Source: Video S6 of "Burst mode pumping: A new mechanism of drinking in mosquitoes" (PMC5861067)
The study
The authors use synchrotron x-ray imaging of live, tethered female Aedes mosquitoes (wild-caught A. vexans and A. cinereus, pooled) and fluid modelling to study the two in-line head pumps, cibarial (upstream) and pharyngeal (downstream), that draw liquid through the food canal of the proboscis towards the esophagus and gut.

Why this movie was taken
It collects sequences chosen to look at air in the feeding system alongside pumping. Six sequences from two mosquitoes (three each; species of each not stated) are shown with numbers; the opening one is labelled "side view". The mosquito is glued by the thorax to a pin, proboscis tip in a drop of 5% glucose with iodine contrast agent. Greyscale transmission x-ray: iodine-marked liquid looks dark; air contains no iodine. Air-filled tracheal tubes are also visible. Recorded at 30 Hz; field of view 1.3 x 1.0 mm. A recorder date and clock are printed in the frame; playback speed is not stated, and title cards or repeated frames may occur.

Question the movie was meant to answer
Where is air in the feeding system, does it move, and what do the two pumps do before, during and after?

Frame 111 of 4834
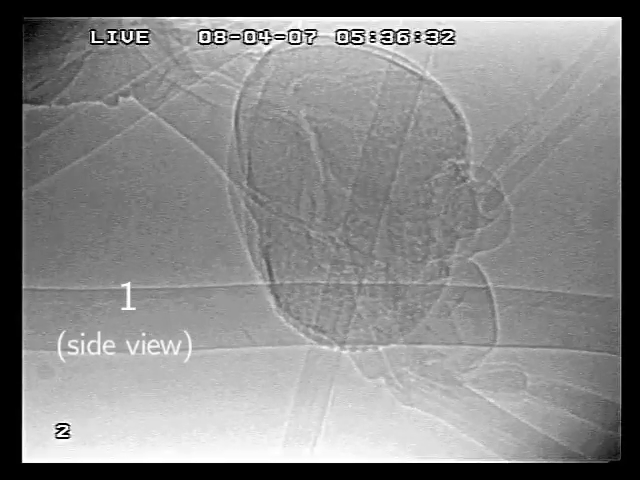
A mosquito drinks with two muscle-driven pumps set in series inside her head. Dilator muscles running from the clypeus and head capsule pull the pump walls outward, creating suction, and the stiff cuticular walls are known to spring back and expel the liquid. In normal drinking, the cibarial pump draws fluid up the food canal and the larger pharyngeal pump behind it takes that fluid over and drives it into the esophagus, with valves limiting backflow. Air challenges this system because a bubble compresses, and its menisci can resist movement through narrow passages. The sequences therefore ask where air sits and whether pumping shifts it.

Here the rounded head is seen from the side, with the antennal base and bulging clypeus at the front, the mouthparts extending below and the thorax behind. The cibarium should lie near the clypeus and the pharynx deeper, toward the neck. Neither pump holds an obvious dark bolus of iodine-marked liquid, so both are probably nearly closed or contain little contrast. The pale, bright-edged lines inside the head are probably air-filled tracheae, which belong to the respiratory system, so they cannot be counted as swallowed air. A single frame cannot show whether she is pumping.

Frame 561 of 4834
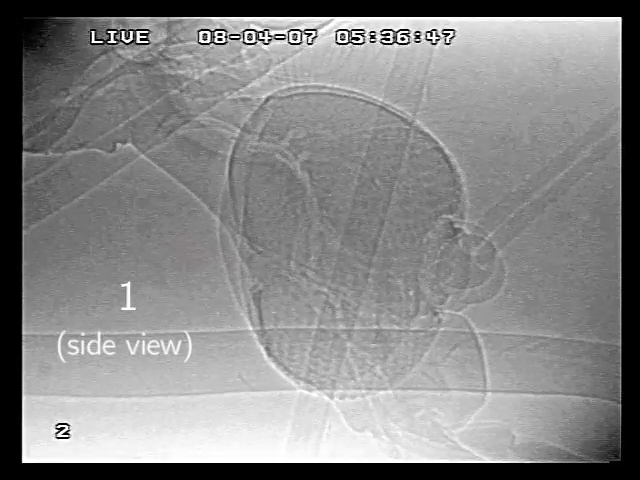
The mosquito makes one very large pharyngeal stroke and then spends about ten seconds clearing air behind it. At 05:36:33 the pharynx at the back of her head swells with iodine-marked liquid, briefly becoming the darkest part of the head, and within 0.3 s it is empty. By 05:36:34, after her head and thorax shift, a dark slug lies in the neck and front thorax, where the esophagus should run.

Air is then moving through the feeding channel itself. By 05:36:34 pale columns occupy the mouthparts and the cibarium behind the clypeus, so the curved, bright-edged outline there is cibarial air and not an open pharynx. Segments of this column advance toward the back of the head while a bubble forms in the neck at 05:36:35 and grows from about 0.08 to 0.12 mm by 05:36:37. Further bubbles follow it toward the thorax until the column in the head is gone, at about 05:36:43. The small stepwise deliveries suggest that ordinary small strokes of the two pumps clear the air gradually, although single strokes are too quick to follow here. The branching pale lines that persist are probably tracheae.

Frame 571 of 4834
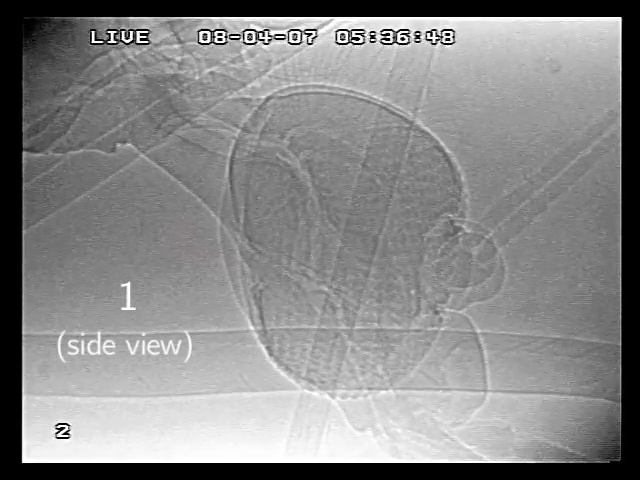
The mosquito's feeding channel holds no distinct air in the head at 05:36:48, and neither pump makes a large stroke. The pharynx keeps the same brightness it has had for several seconds, and the cibarium shows no pale column, so the air drawn in earlier has been passed back. A rounded rim remains deeper in the front thorax, probably air held there.

The stretch between neck and thorax stays fairly dark, which fits marked liquid lying in the esophagus, but its shade varies no more than it did during the previous two seconds. This brief stretch therefore does not show a new delivery. The pharyngeal wall shifts only slightly, at most a small stroke.

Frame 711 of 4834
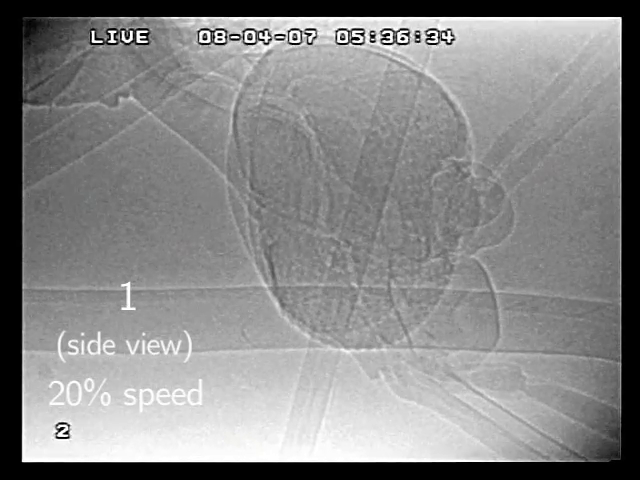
The mosquito's pharyngeal pump makes a complete burst stroke, now resolved because the recording returns to 05:36:33 at 20% speed. The pharynx, at the back of the head, darkens and bulges over roughly 0.2 s as it fills with iodine-marked liquid, pushing the neighbouring pale tracheae outward. Its dilator muscles are probably pulling the walls apart. Less than about 0.06 s later it is pale again, and a dark slug has appeared in the neck and front thorax and stays there. Slow filling and abrupt emptying fit muscle-driven suction followed by elastic recoil, and the slug's position shows that the stroke drives liquid gutward.

As the pharynx empties, a pale column with thin dark edges appears in the mouthparts and extends up behind the clypeus into the cibarium. It is brighter than the same tissue was before, so it is air, not a thin layer of marked liquid. Air has therefore been drawn into the food canal behind the liquid. No bubble is distinct in the neck yet.

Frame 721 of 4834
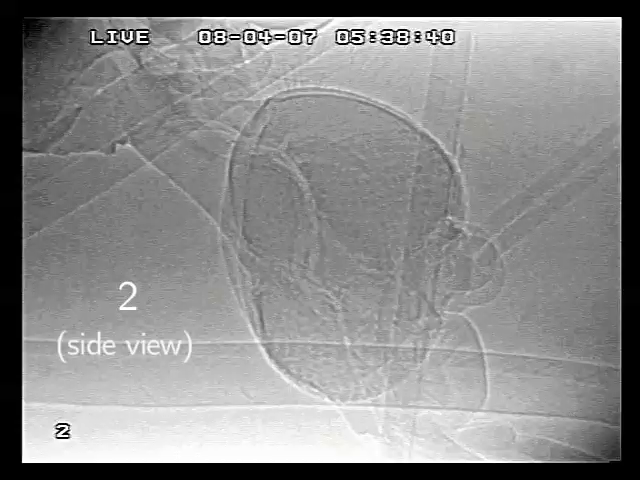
This is a second feeding episode, about two minutes later by the clock (05:38:40), probably in the same mosquito, since the head, clypeus and notched edge behind the neck match the first sequence. She appears to be between intakes: no air column is distinct in the mouthparts or cibarium, and the pharynx holds no dark bolus. Because the recording jumps here, the absence of air in the cibarium does not show how the earlier column was cleared. Both chambers are probably near their closed resting state, where elastic walls would hold them with the dilator muscles relaxed, although unmarked contents would be hard to see.

The curved pale line in the back of the head has the same shape as before, which supports reading it as a trachea. No rounded bubble is distinct in the pumps or neck, but a small rounded outline deeper in the front thorax may be air retained from earlier swallowing. The lower position of head and thorax together reflects repositioning. This gives a baseline against which any later filling or air entry can be judged.

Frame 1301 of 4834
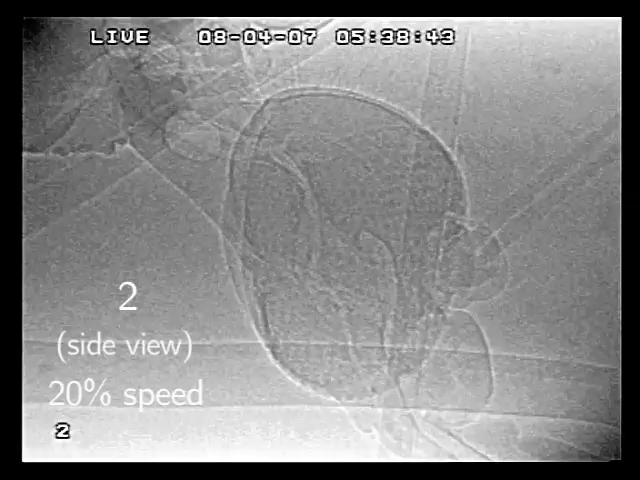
The mosquito's pharynx makes another burst stroke and pulls air in behind the liquid. At 05:38:42, clearest in the slowed replay, the cibarium behind the clypeus darkens first and the pharynx then swells with marked liquid over about a quarter of a second. Just as the pharynx reaches its fullest, a pale air column runs up the mouthparts and into the cibarium. Within about 0.06 s the pharynx has emptied, a dark slug lies in the neck and front thorax, and air has followed it, with a small bubble about 0.06 mm across just behind the head. The order is therefore cibarial filling, pharyngeal filling, expulsion gutward, then air.

The hooked outline in the mid-head is this air in the cibarium and the passage leading back from it. Over the next half second or so the neck bubble enlarges to about 0.1 mm, still behind the dark slug, while the column in the head breaks and advances.

In the real-time pass, small bubbles continue to reach the front thorax, and a single round bubble about 0.18 mm across is held there by 05:38:46–50 with little air left in the head. Small, repeated strokes probably clear what the burst drew in.

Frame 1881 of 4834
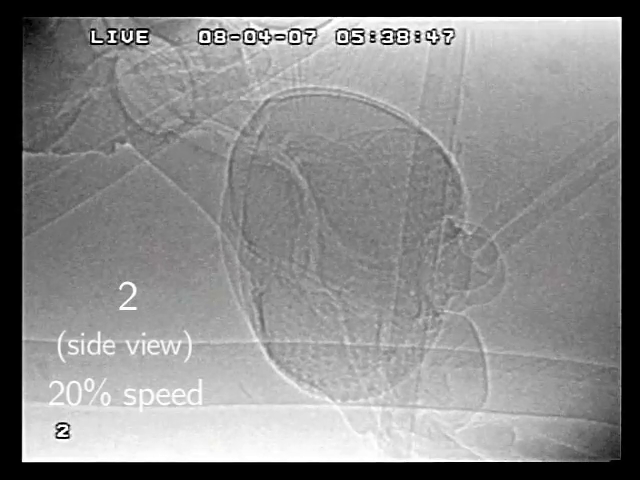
The mosquito clears the air column from her head in small portions, and these portions merge into one bubble in the front thorax. At 05:38:43–46 the pale column in the mid-head repeatedly breaks, advances toward the pharynx and refills from the mouthparts, and a small bubble appears in the neck each time. Several times that small bubble touches the larger one ahead of it and is gone when the larger one has expanded, so merging is now well supported, although the film between them is not seen breaking. The thoracic bubble grows from about 0.13 to 0.18 mm across, more than doubling in volume if spherical.

These portions fit small strokes of the two pumps working in turn, unlike the single large stroke that began the episode; the pharynx shows no comparable dark filling here. By about 05:38:46–47 the column has shortened from the front backward and disappeared, so the hooked and curved mid-head outlines were air in the pump passage, and their fading marks clearance. The large bubble stays round and edges slightly backward, so air is collecting in a wide or distensible part of the foregut. The diverticula that branch from the foregut are possible destinations, but they are not resolved here.

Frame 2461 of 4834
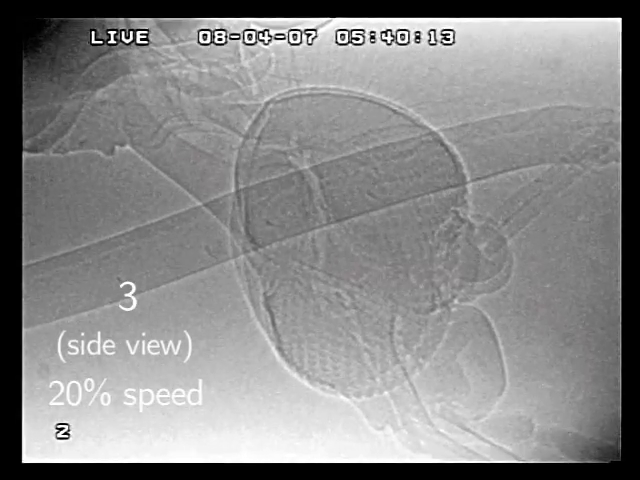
The mosquito takes in a single large portion of air in her third episode. At the end of sequence 2 the round bubble is still held in the front thorax and the pumps show no large filling. When sequence 3 opens at 05:40:09, a rounded bubble lies deeper in the front thorax, but within about 0.6 s it is gone from view, so this stretch is a temporary collecting site that clears gutward.

At 05:40:13 in the real-time pass, a pale air column appears in the mouthparts and cibarium, and within about 0.3 s a bubble some 0.16 mm across occupies the front thorax. A residual column then stays in the mid-head passage; this is the hooked outline there.

The slowed replay returns to 05:40:12, before that delivery. By 05:40:13 the column is entering again, first in the mouthparts just below the clypeus. Its dark curved edge could be mistaken for marked liquid, but its interior is paler than before, so suction is drawing in air. The pharynx has not yet opened distinctly. The pale, round-ended outline in the neck persists throughout, so it is more likely a trachea than moving air.

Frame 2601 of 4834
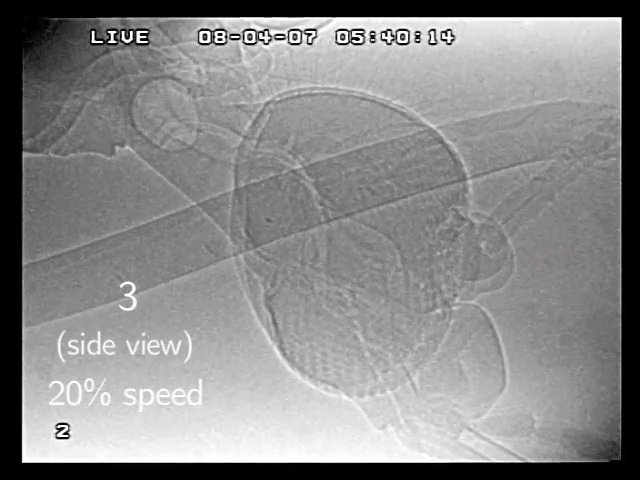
The mosquito's pharynx fills with air and expels it in one abrupt stroke. From 05:40:13 a pale column climbs from the mouthparts through the cibarium, reaching the back of the head in about 0.3 s. The pharynx then opens around it as a pale, rounded chamber about 0.13–0.14 mm across in side view, displacing the trachea above it. This is the pharyngeal filling of the earlier bursts, except that the chamber turns pale because it holds air and not marked liquid.

Less than about 0.06 s later the chamber has collapsed and a tongue of air spans the neck and front thorax. Over roughly the next 0.1–0.2 s it draws up into a nearly round bubble about 0.16 mm across, or roughly 2 nl if spherical, and then barely moves. Surface tension and a wider gut lumen probably cause the rounding. Collapse and delivery coincide, so the pharyngeal pump is the driver here.

A pale column remains in the cibarium and the passage behind it afterward, so the stroke did not clear all the air. Unlike in sequence 2, merging of small bubbles is not needed. The fixed round-ended neck outline remains beneath the bubble, supporting its reading as a trachea.

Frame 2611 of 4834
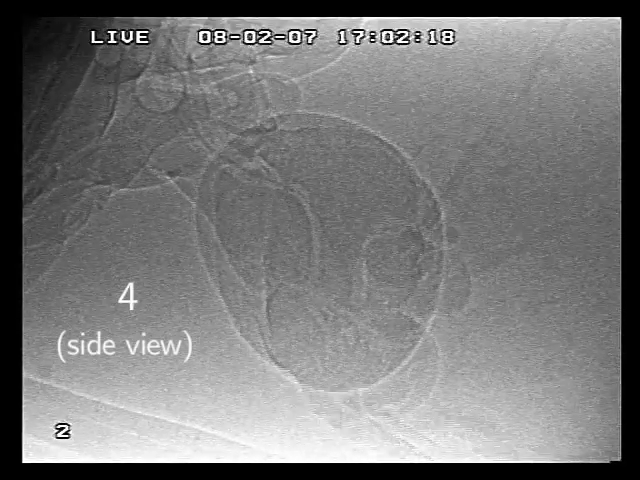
The recording has moved to a fourth feeding episode, almost certainly in the second mosquito. The printed date is two days earlier, and the head, neck and thorax outlines differ, so the disappearance of the previous bubble says nothing about transport. The first mosquito's air was still held in her front thorax when her sequence ended.

This female may already have air in her foregut. A rounded, pale outline about 0.1 mm across lies in the front of the thorax behind the neck, with smaller rounded outlines nearby. Their position suits an esophageal bubble, but air-filled tracheae could look the same, and only movement or change in size would separate them.

Inside the head, neither pump shows a distinct dark bolus. The long curved pale lines toward the back resemble the tracheae of the first mosquito, although a pharyngeal wall could contribute. Small dark patches where the head meets the neck could be marked liquid or overlapping cuticle. Pump phase cannot be read yet, so this serves as her baseline.

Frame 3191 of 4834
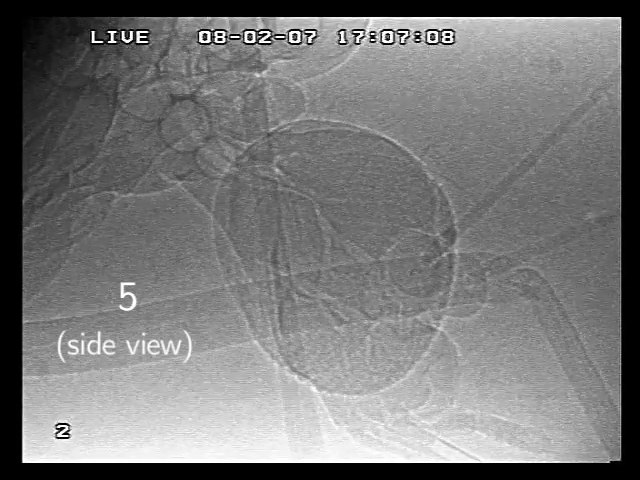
The second mosquito also fills her pharynx with air and expels it as one bubble. After a quick head turn in sequence 4, the small rounded outline of her baseline shifts deeper into the thorax by 17:02:21, so it was swallowed air and not a trachea. A much larger bubble, about 0.15–0.16 mm in mean width, then arrives behind it.

The slowed replay resolves the cause. At 17:02:21 the pharynx at the back of her head opens over about a quarter of a second as a pale, air-filled chamber, fed by a pale column from the mouthparts and cibarium. Less than about 0.06 s later the chamber has collapsed, and an air tongue is leaving the neck. It rounds up in the front thorax and is still held at 17:02:24 in the real-time pass. The smooth curved line bounding the mid-head is displaced as the chamber opens, so it probably lies against the pharynx.

Five minutes later, in sequence 5, a second delivery occurs at 17:07:07. A pale column appears in the mouthparts and cibarium, and within about 0.3 s two bubbles sit in line from neck to thorax, with others farther back and dark liquid wedged between them. Liquid films are probably delaying their merging. The straight dark bands crossing the head are overlapping appendages, not liquid.

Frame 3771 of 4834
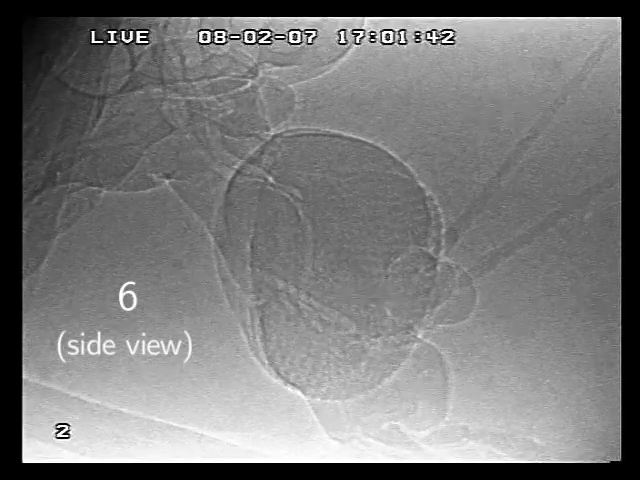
The second mosquito delivers two bubbles in one quick pharyngeal stroke, and the slowed replay of sequence 5 shows air reaching the pump first. At 17:07:07 a pale column lengthens through the mouthparts and cibarium. Over about 0.2 s the pharynx opens slightly at its back end, less widely than in sequence 4, and holds pale air. Within about 0.06 s it has closed and two bubbles, about 0.11 and 0.08 mm across, lie in the neck. The head stays nearly still, so the changing mid-head outlines are the pump and its contents. Some air remains in the cibarium and is not cleared before the sequence ends.

Sequence 6 goes back to 17:01:31, before sequences 4 and 5. At 17:01:35 she turns her head rapidly. Once she is back in side view, a pale air column fills the cibarium, and at 17:01:37 a tongue of air lies in the neck, becoming an oval bubble by 17:01:38. By 17:01:39–40 the column in the head is gone, and a small bubble with dark liquid beside it follows in the neck. The larger bubble shifts deeper at about 17:01:41, so the feeding channel in her head is now clear of visible air.

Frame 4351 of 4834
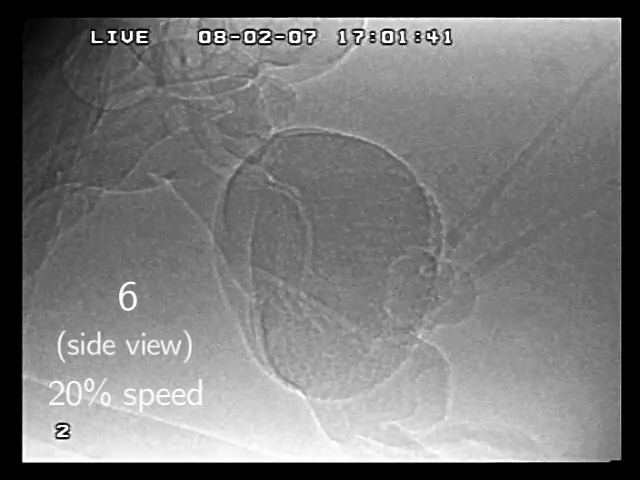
The second mosquito clears air from her head before a new liquid delivery. In the real-time pass, at 17:01:42–43, a dark slug of marked liquid with a small bubble inside it appears in the front thorax within about 0.3 s. That speed suggests a burst stroke, but the pump filling falls between views.

The slowed replay returns to 17:01:37. The curved pale outline from the proboscis base up behind the clypeus is air in the cibarium, and an oval bubble already lies behind the neck. The column persists through 17:01:38, then shortens toward the back of the head and is gone by 17:01:39. As it clears, a much smaller bubble appears in the neck and dark liquid follows it. The large oval, by then about 0.13 by 0.16 mm, moves deeper into the thorax during 17:01:40, where a larger rounded outline remains at 17:01:41.

No large pharyngeal filling accompanies this clearance, so small strokes probably did it, as in sequence 2. The forked mid-head lines become a smoother outline because the air column between them has gone, not because of a change in viewing angle.

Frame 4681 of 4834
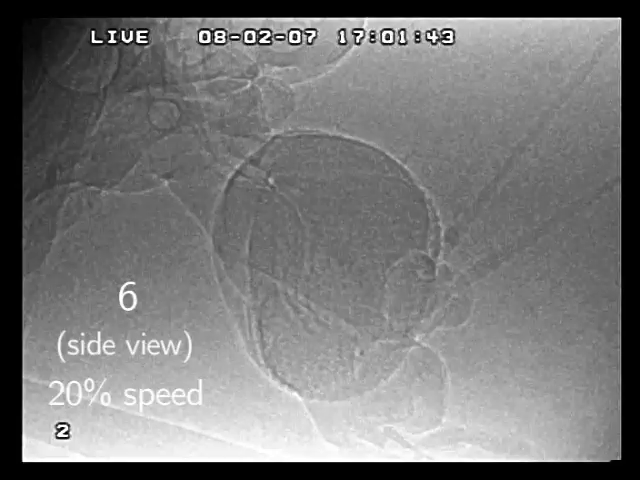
The second mosquito makes a burst stroke of liquid after her head has been cleared of visible air. At 17:01:42–43 the cibarium behind the clypeus darkens, and the pharynx at the back of her head swells with marked liquid over roughly 0.15 s. Less than about 0.06 s later the pharynx is pale again and a dark slug has appeared at the neck and front thorax. The darkening is weaker than in the first mosquito, but it has the same place, order and abrupt end. Air in the head is therefore not needed at the moment of a burst, although air had been there about three seconds earlier.

A bubble about 0.07 mm across then shows inside this dark slug and sharpens within a few tenths of a second. It probably holds residual air carried or broken off by the slug; if spherical, it contains only about an eighth of the air in a 0.14 mm bubble. The larger outline deeper in the thorax is still faintly visible, perhaps farther back, so the small bubble is unlikely to be that air flowing back. The bright spot and short paired lines at the back of the head shift as the pharynx fills and closes, so they probably lie against its wall.

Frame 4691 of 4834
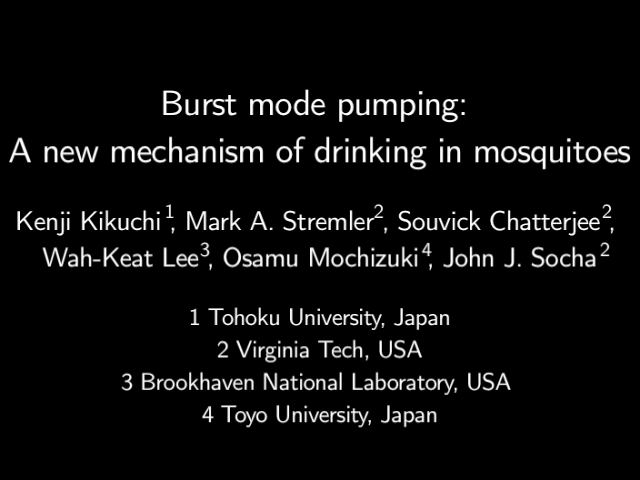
The second mosquito's feeding is not followed any further: the recording gives way to closing credits, so the fate of her last small bubble, still at the front of the thorax when imaging stops, is unknown. Its disappearance here is not transport.

The credits name the authors' interpretation, "burst mode pumping", a distinct way of drinking. The sequences support it: in both mosquitoes the pharynx swelled over roughly 0.15–0.3 s and emptied within about 0.06 s. It was filled with marked liquid in sequences 1, 2 and 6, and with air in sequences 3, 4 and, less widely, 5. Its collapse each time put a slug or bubble into the neck and front thorax, so air does not block swallowing outright. In sequences 1 and 2 the visible air column entered behind the liquid and was then cleared in small portions, whereas in sequences 3–5 air reached the pharynx before it closed. In sequence 6 the head was clear of visible air before the stroke. The association with air is therefore consistent with bursts helping to clear it, but the movie does not show that air triggers them.

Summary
A drinking mosquito draws liquid with her cibarial pump, and her pharyngeal pump passes it to the esophagus. Here the pharynx of both mosquitoes made occasional very large strokes, filling over roughly 0.15–0.3 s and emptying within about 0.06 s.

In the first mosquito, the pharynx filled with marked liquid at 05:36:33 and 05:38:42, and each stroke sent a dark slug into the neck. Air ran up the mouthparts into the cibarium behind the liquid, then reached the thorax in small portions; in sequence 2 these merged into a bubble that grew from about 0.13 to 0.18 mm. At 05:40:13 the pharynx filled with air and ejected it as one bubble of about 0.16 mm.

In the second mosquito, air-filled strokes delivered a bubble of about 0.15–0.16 mm at 17:02:21 and two smaller ones at 17:07:07. In sequence 6, recorded earlier, she cleared air from her head by 17:01:39–40, then made a liquid-filled burst at 17:01:42–43 that left a small bubble in its slug.

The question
The movie answers most of this. Air lies in the mouthparts, the cibarium, the pharynx during some strokes, and the neck and front thorax (frames 163, 1153, 2494, 2935). It moves gutward and pauses in the front thorax. Fixed pale lines in the head and neck are probably tracheae.

Before delivery, the cibarium holds liquid (sequences 2 and 6) or an air column (3–5). During a burst, the pharynx swells and collapses (frames 649–667, 1117–1162, 2485–2503, 2899–2944, 3358–3376, 4582–4609). Afterward, small portions clear the head in sequences 1 and 2, while air stays in the cibarium in 3 and 5. Bursts occur alongside air, but a trigger is not shown.

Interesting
1. The single bubbles of sequences 3 and 4 are similar, about 0.15–0.16 mm, or roughly 2 nl if spherical, and sequence 3's came from a pharynx about 0.13–0.14 mm across in side view. A full pharyngeal stroke may eject a fairly fixed volume, while small strokes deliver fractions of it. Confidence is moderate; two views of pharynx and bubble, frame by frame, would test this.

2. Air pauses in the front thorax, and that site later clears. It may be a distensible esophageal end that sorts air into a diverticulum. I am fairly confident of the pause, but not of sorting. Longer imaging of the thorax and abdomen could follow each bubble's fate.

3. Air comes up through the mouthparts, and in sequences 1 and 2 it follows the large liquid stroke. A burst might therefore draw air in as well as clear it. The source, at the drop surface or at leaky mouthpart joints, lies out of view. Confidence in the order is good, but low for cause. Imaging the proboscis and head together, with the tip fully submerged or deliberately given a bubble, would separate these.

